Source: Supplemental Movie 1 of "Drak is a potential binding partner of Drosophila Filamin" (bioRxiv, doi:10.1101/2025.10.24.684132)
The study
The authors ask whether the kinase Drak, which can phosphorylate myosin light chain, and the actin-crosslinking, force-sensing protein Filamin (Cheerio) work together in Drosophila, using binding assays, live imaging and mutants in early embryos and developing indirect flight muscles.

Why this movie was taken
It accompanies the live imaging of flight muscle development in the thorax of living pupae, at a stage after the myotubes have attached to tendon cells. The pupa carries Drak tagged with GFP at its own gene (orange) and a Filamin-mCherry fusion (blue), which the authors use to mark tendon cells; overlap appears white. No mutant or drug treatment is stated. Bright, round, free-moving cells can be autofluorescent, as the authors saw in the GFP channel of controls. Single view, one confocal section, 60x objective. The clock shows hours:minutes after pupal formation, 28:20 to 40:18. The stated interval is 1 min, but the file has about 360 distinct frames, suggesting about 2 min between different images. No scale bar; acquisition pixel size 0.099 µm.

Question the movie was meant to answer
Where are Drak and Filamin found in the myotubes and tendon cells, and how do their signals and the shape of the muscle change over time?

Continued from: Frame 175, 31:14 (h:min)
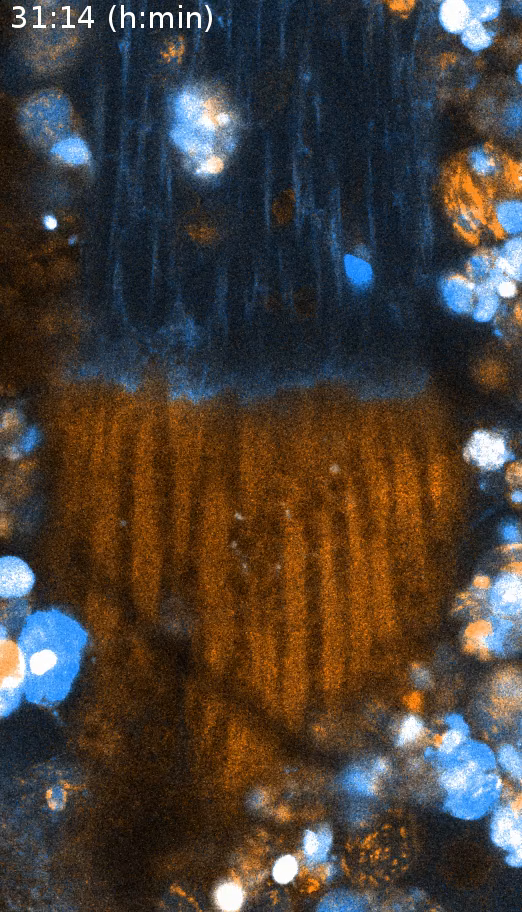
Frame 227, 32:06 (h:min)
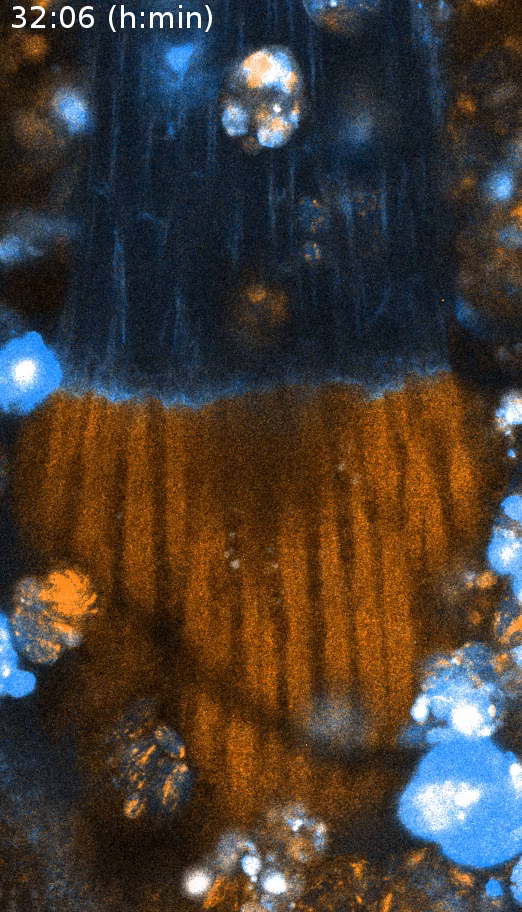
The muscle's axial order sharpens and its shape becomes more barrel-like. Drak-GFP bands now run almost unbroken from tip to cleft, with the outer ones curving outward. Some resume in line beyond the cleft, suggesting that the nerve or trachea lies across continuous muscle rather than separating it. Bundles along long dark lanes seem likelier than short gaps around nuclei, though Drak alone cannot show whether the bands are myofibrils.

The flanks widen near the tendon, mainly by 31:32, then change little. On the side of the once-taller tip, the tip still draws closer to the punctum in the same myotube, by about a sixth; on the neighbouring side the tip-to-punctum distance holds. Compaction confined to one side fits this, but tilt of a curved muscle end across the section could mimic it.

From about 31:40 the Drak signal and the tendon cells' Filamin-mCherry cap both dim centrally, while the cap becomes a thin, crisp line at the sides. Joint dimming points to a curved junction leaving focus rather than loss of either protein. Drak remains unenriched at the tips.

A cell with GFP-only rods slips between tendon processes by 31:40, changes outline and fades; the processes stay straight.

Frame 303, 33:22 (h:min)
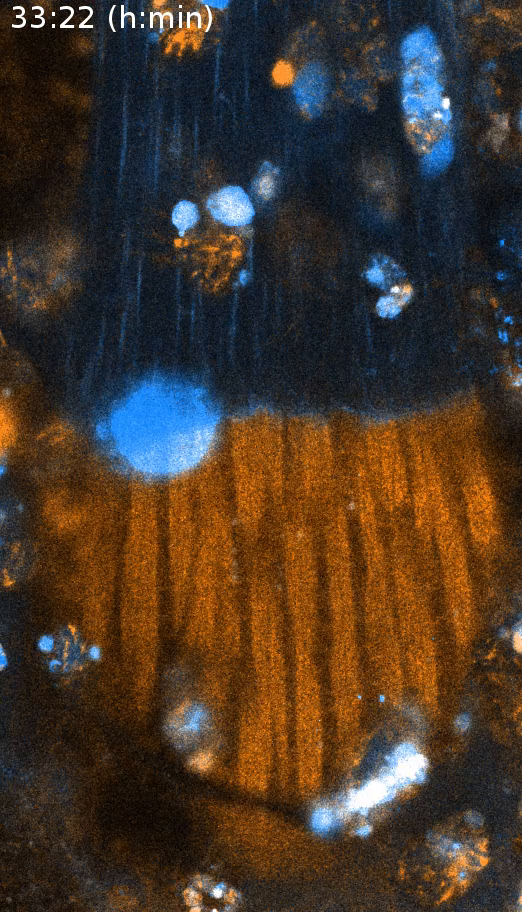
The muscle reaches a broad, strongly banded form, and Drak-GFP in it becomes nearly twice as bright above background as in the first two hours, with most of the rise after 32:20. The neighbouring tendon does not brighten, so this is not a change across the whole field; more protein, denser packing in a thicker muscle, or a better-placed section could all contribute. The bands extend almost unbroken from both tips to the cleft, fanning apart toward the tendon and drawing together away from it, as bundles following a barrel-shaped muscle would. The dim central patch clears by about 32:20–32:32, confirming it was not local loss of Drak.

Both tips now recede, and the once-taller side ends slightly deeper than its neighbour. On the neighbouring side the puncta move back with the tip, so that part shifts as a block. Inward pull by a compacting muscle would look like this, as would tissue drift. The cleft moves away from the tips by more than they recede, so it slides relative to the tissue in the section and is a poor ruler of length.

The tendon cells' Filamin-mCherry cap and processes look fainter, through depth change, bleaching or real reduction. Drak remains unenriched at the tips. A rounded Filamin-mCherry-positive cell lingers at the junction's flank, then moves over one tip after 33:08. A lobed cell reaches the cleft's end and elongates, fitting a crawling haemocyte or passive deformation.

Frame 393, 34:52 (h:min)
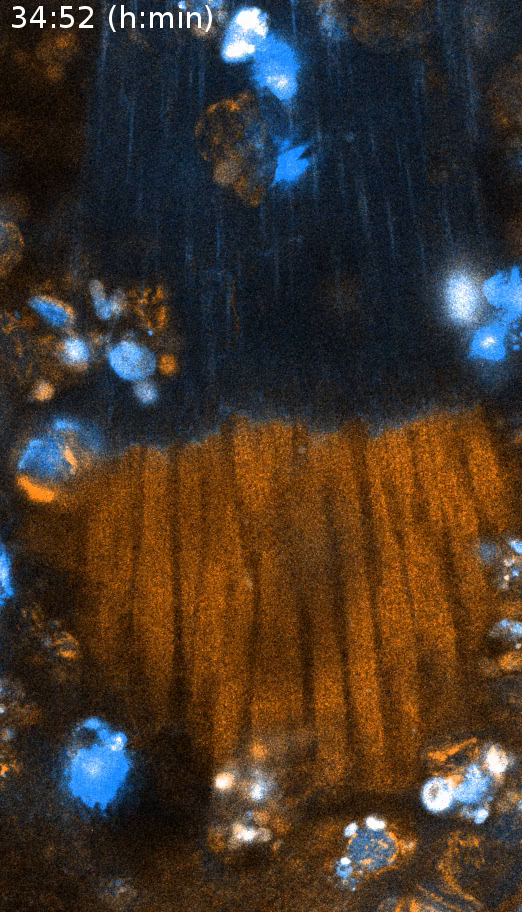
The myotubes stay anchored and keep their banded order, and the tips almost stop receding, so the muscle appears to have reached a plateau. The authors place maximum compaction at 33–35 h, which this pause fits. The tip outline is clearly scalloped by 34:22: one flank's tip lies lower and a notch separates the others, all still edged by the tendon cells' thin Filamin-mCherry cap. The lower flank is the side that was tallest at 28:20, so the original stepped outline has not come back; its order has reversed. That argues against the section merely returning to its old plane. The cleft moves toward the tips by 33:52, then returns, fitting depth drift of that structure.

Drak-GFP stays bright until about 33:40, then a hazy dim patch appears mid-muscle, clear from about 34:22, more like defocus or overlying tissue than Drak loss. Drak remains unenriched at the tips.

The large Filamin-mCherry-positive cell leaves the junction after 33:36, travels along the muscle to its flank by 34:22, then can no longer be followed. Bands where it passed look undisturbed, so it probably slid over the surface or between fibres, as a haemocyte or drifting cell might. Among the straight tendon processes, a body with a GFP-only mesh drifts to the lateral edge, where other loose cells gather.

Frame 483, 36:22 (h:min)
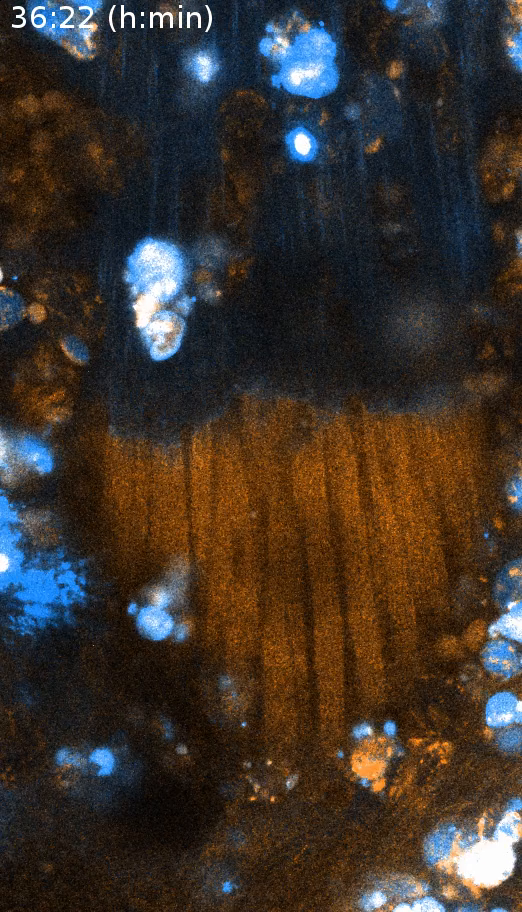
The muscle stays anchored and banded, but its profile becomes narrower and more tapered, and its Drak-GFP begins to dim. The bands persist and converge away from the tendon, with one flank drawing in first on its far side, from about 35:08. By 36:22 the belly is about a quarter narrower than at 34:52, and the tips sit slightly nearer the tendon. A thinner muscle whose tips move outward is what the start of re-elongation should look like: in other work flight muscle fibres begin to elongate after about 32 h, once compaction ends [PMC6005683]. The section drifting to a narrower part of a barrel-shaped fibre would also narrow the profile, so the two cannot yet be separated. The tendon cells' Filamin-mCherry cap turns hazier while following the stepped tips, and Drak remains unenriched there.

A cell cluster with GFP-only spindles travels steadily from the junction along the tapering flank until 35:52. Larger streaked GFP-only bodies pass the far end around 35:22–35:36. These could be larval muscle debris, perhaps carried by haemocytes, or autofluorescent material, so they are poor evidence of Drak. A lobed clump appears among the tendon processes by 35:52 and nears the junction without bending them.

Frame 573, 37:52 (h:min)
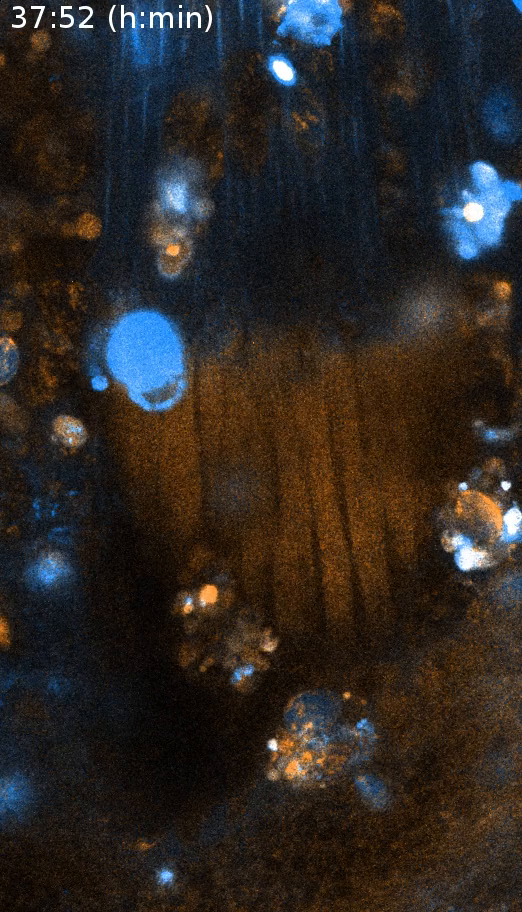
The muscle–tendon unit shifts toward the tendon's epidermal side, gradually at first and faster after about 37:22. The myotube tips and the lobed clump lodged among the tendon processes move by similar amounts, and the junction stays intact. Muscle contraction would pull the tips the other way. Shortening of the tendon extensions beyond the clump, as happens when flight muscles re-elongate, would carry both along; tissue movement or specimen drift would look similar.

The muscle's tapered far end recedes further than the tips advance, so the visible muscle is shorter as well as narrower, and its Drak-GFP is dimmer. Loss of length and width together suits a section leaving the fibre's widest plane, so true fibre length cannot be read here. The lengthwise bands persist, and Drak is still not enriched at the tips. From about 36:48 a weak Filamin-mCherry signal becomes detectable inside the muscle just behind the tips, interrupted by the same dark lanes as Drak-GFP, which hints that Filamin is beginning to show in the myotubes themselves.

Granular loose cells gather around the far end from 36:52 and linger there, as haemocytes carrying debris or fat body cells might. By 37:52 a smooth, swollen Filamin-mCherry-positive cell, probably the one beside the tendon at 37:36, covers one tip. It is not part of the tendon cap.

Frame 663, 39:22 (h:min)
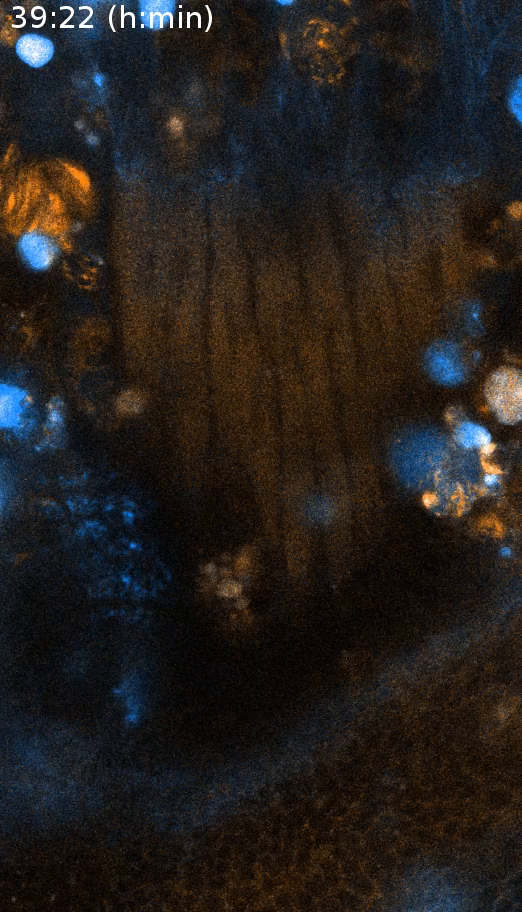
The muscle keeps advancing toward the tendon's epidermal side and now looks longer. Its tips move steadily that way and form a nearly level front by 39:08, while its far end shifts less. In other work, compacted flight muscle fibres elongate after about 32 h as the tendon extensions shrink [PMC6005683], so this may be that phase.

The proof is incomplete. The clump among the tendon processes moves much like one flank's tip, so whole-tissue movement could contribute, and the central tips may partly be entering focus. The epithelium-like sheet with a Filamin-mCherry-positive edge also nears the muscle's far end.

Filamin-mCherry now shows inside the muscle as well as in the tendon. Behind the tips it follows the Drak-GFP bands closely and is missing from the same dark lanes, although Drak-GFP is dimming, so Filamin is probably in the myotubes' own cytoplasm or fibril bundles. It is strongest near the tips, where some overlap with an oblique tendon edge may add to it. Drak-GFP bands persist with sharper dark lanes, without tip enrichment. The tendon's Filamin-mCherry processes become hazy, through depth, bleaching or remodelling.

The swollen cell leaves the tip by 38:22. A spiky Filamin-positive cell, perhaps a haemocyte, appears at the flank, and later a faint Filamin-positive mesh remains nearby.

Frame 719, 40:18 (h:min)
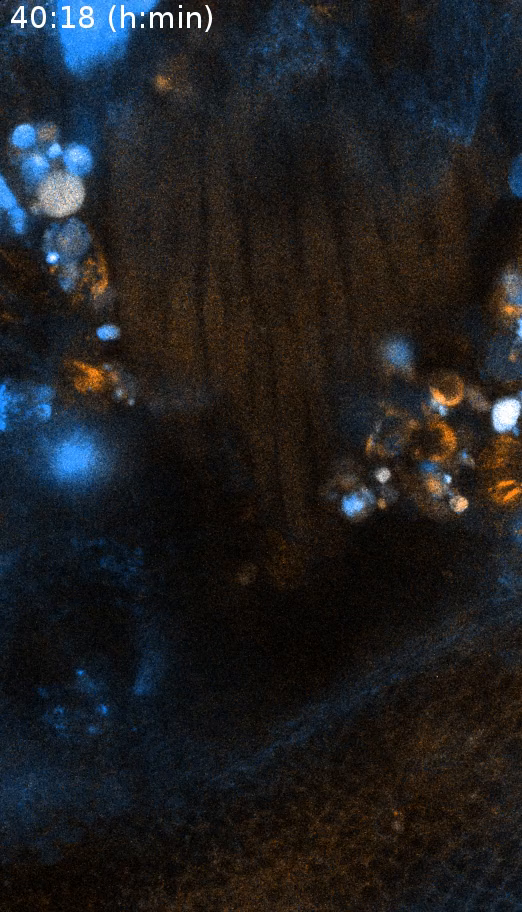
The muscle's tip end keeps advancing toward the tendon's epidermal side, and its lengthwise Drak-GFP bands can be followed farther that way, clearly by 39:50. The small body among the tendon processes and one flank's tip advance together, while the epithelial sheet near the far end hardly moves. Shortening tendon extensions could pull the junction this way, as they do in other work, but local tissue movement remains possible. Meanwhile the far end tapers and dims, so re-elongation is not proven.

Filamin-mCherry is now seen through much of the muscle, not only in the tendon. It repeats the Drak-GFP bands and leaves the same dark lanes, with similar contrast, and relative to Drak-GFP it is about four times stronger behind the tips than at 35–36 h. A tendon layer lying over the muscle would blur the lanes, so Filamin most likely lies inside the myotubes, perhaps entering assembling myofibrils, where it is found at Z-discs later [PMC5521747]; no sarcomere pattern is visible here. Part of the ratio comes from fading Drak-GFP, through depth, bleaching or real decline. Drak never visibly enriches at the tips.

A streaked GFP-only body slides along the flank away from the tendon, quickly until 39:50, then slows and shrinks from view. It is perhaps larval muscle debris inside a haemocyte. A Filamin-mCherry-positive, vacuole-like cluster follows without deforming the muscle.

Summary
An indirect flight muscle pulls on epidermal tendon cells, whose long cytoskeletal extensions carry the load while the muscle builds ordered contractile bundles. At 28:20 the myotubes are attached, with diffuse Drak-GFP. Tendon cells hold Filamin-mCherry in a thick cap over the stepped tips and in straight processes, and also carry GFP-channel signal that fades by about 30:00. Lengthwise Drak-GFP streaks appear around 29:18–29:58 and become long parallel bands by 31:14–33:22, while Drak-GFP nearly doubles in brightness, peaking near 33:20–33:40. Over the same hours the belly broadens and the taller tip recedes steadily: from 29:14 to 32:38 it loses about 60% of its distance to a punctum in the same myotube, while the neighbour's tip does not. This fits compaction on one side, with the domed end leaving focus as a contributor. The tips pause from about 33:30 to 36:00, then advance far toward the epidermis by 40:18 as the muscle narrows and Drak-GFP dims. Re-elongation as tendon extensions shorten is plausible, though tissue movement contributes. From about 36:48 Filamin-mCherry also appears inside the muscle, along the Drak bands. Loose cells moved throughout without visibly bending the tendon processes.

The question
The movie answers this largely. Drak-GFP lies throughout the myotubes without visible tip enrichment, becomes organised into lengthwise bands that persist to 40:18, and is brightest at 33–35 h, when the authors place maximum compaction. Tendon cells show a GFP-channel signal mainly at the start. Filamin-mCherry is at first concentrated in the tendon cap and processes (28:20, 28:54, 29:40); its cap changes from thick mesh to thin line to haze, for which depth drift and bleaching are possible causes. Late in the movie weak Filamin-mCherry shares the Drak-GFP bands inside the muscle (38:20–40:18), with the same dark lanes, so it is probably real overlap in the myotubes. Muscle shape goes from stepped, to broad with receding tips, to a plateau, to narrower with advancing tips. That sequence matches compaction then elongation, but one section cannot prove the change in length. Overlap in loose cells may be autofluorescence. The movie cannot show whether the proteins interact or what they do.

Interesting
1. Dark lanes separate the Drak-GFP bands and persist through focus changes. Drak may associate with assembling myofibrils, or be excluded from them or from rows of nuclei. I am confident the order is real, but unsure of its identity. Imaging Drak-GFP with labels for actin, myosin and nuclei would test this, with untagged controls for autofluorescence.

2. Filamin-mCherry emerges in the muscle just as the tips advance, strongest near the tips and following the Drak bands. It may be made by the myotubes and loaded into growing myofibrils, or partly reflect tendon folds interlocking with the muscle end. I am fairly confident that it is inside the muscle. Muscle-only and tendon-only tagging or knockdown of Filamin, with z-stacks, would decide.

3. An unlabelled oblique cleft crosses the muscle for hours, sometimes in line with a faint Filamin-positive strand, and some bands resume beyond it. It slides relative to the puncta. A motor nerve or tracheal branch is plausible, and I am moderately confident. Neuronal and tracheal markers in z-stacks would identify it and show whether it indents the muscle.

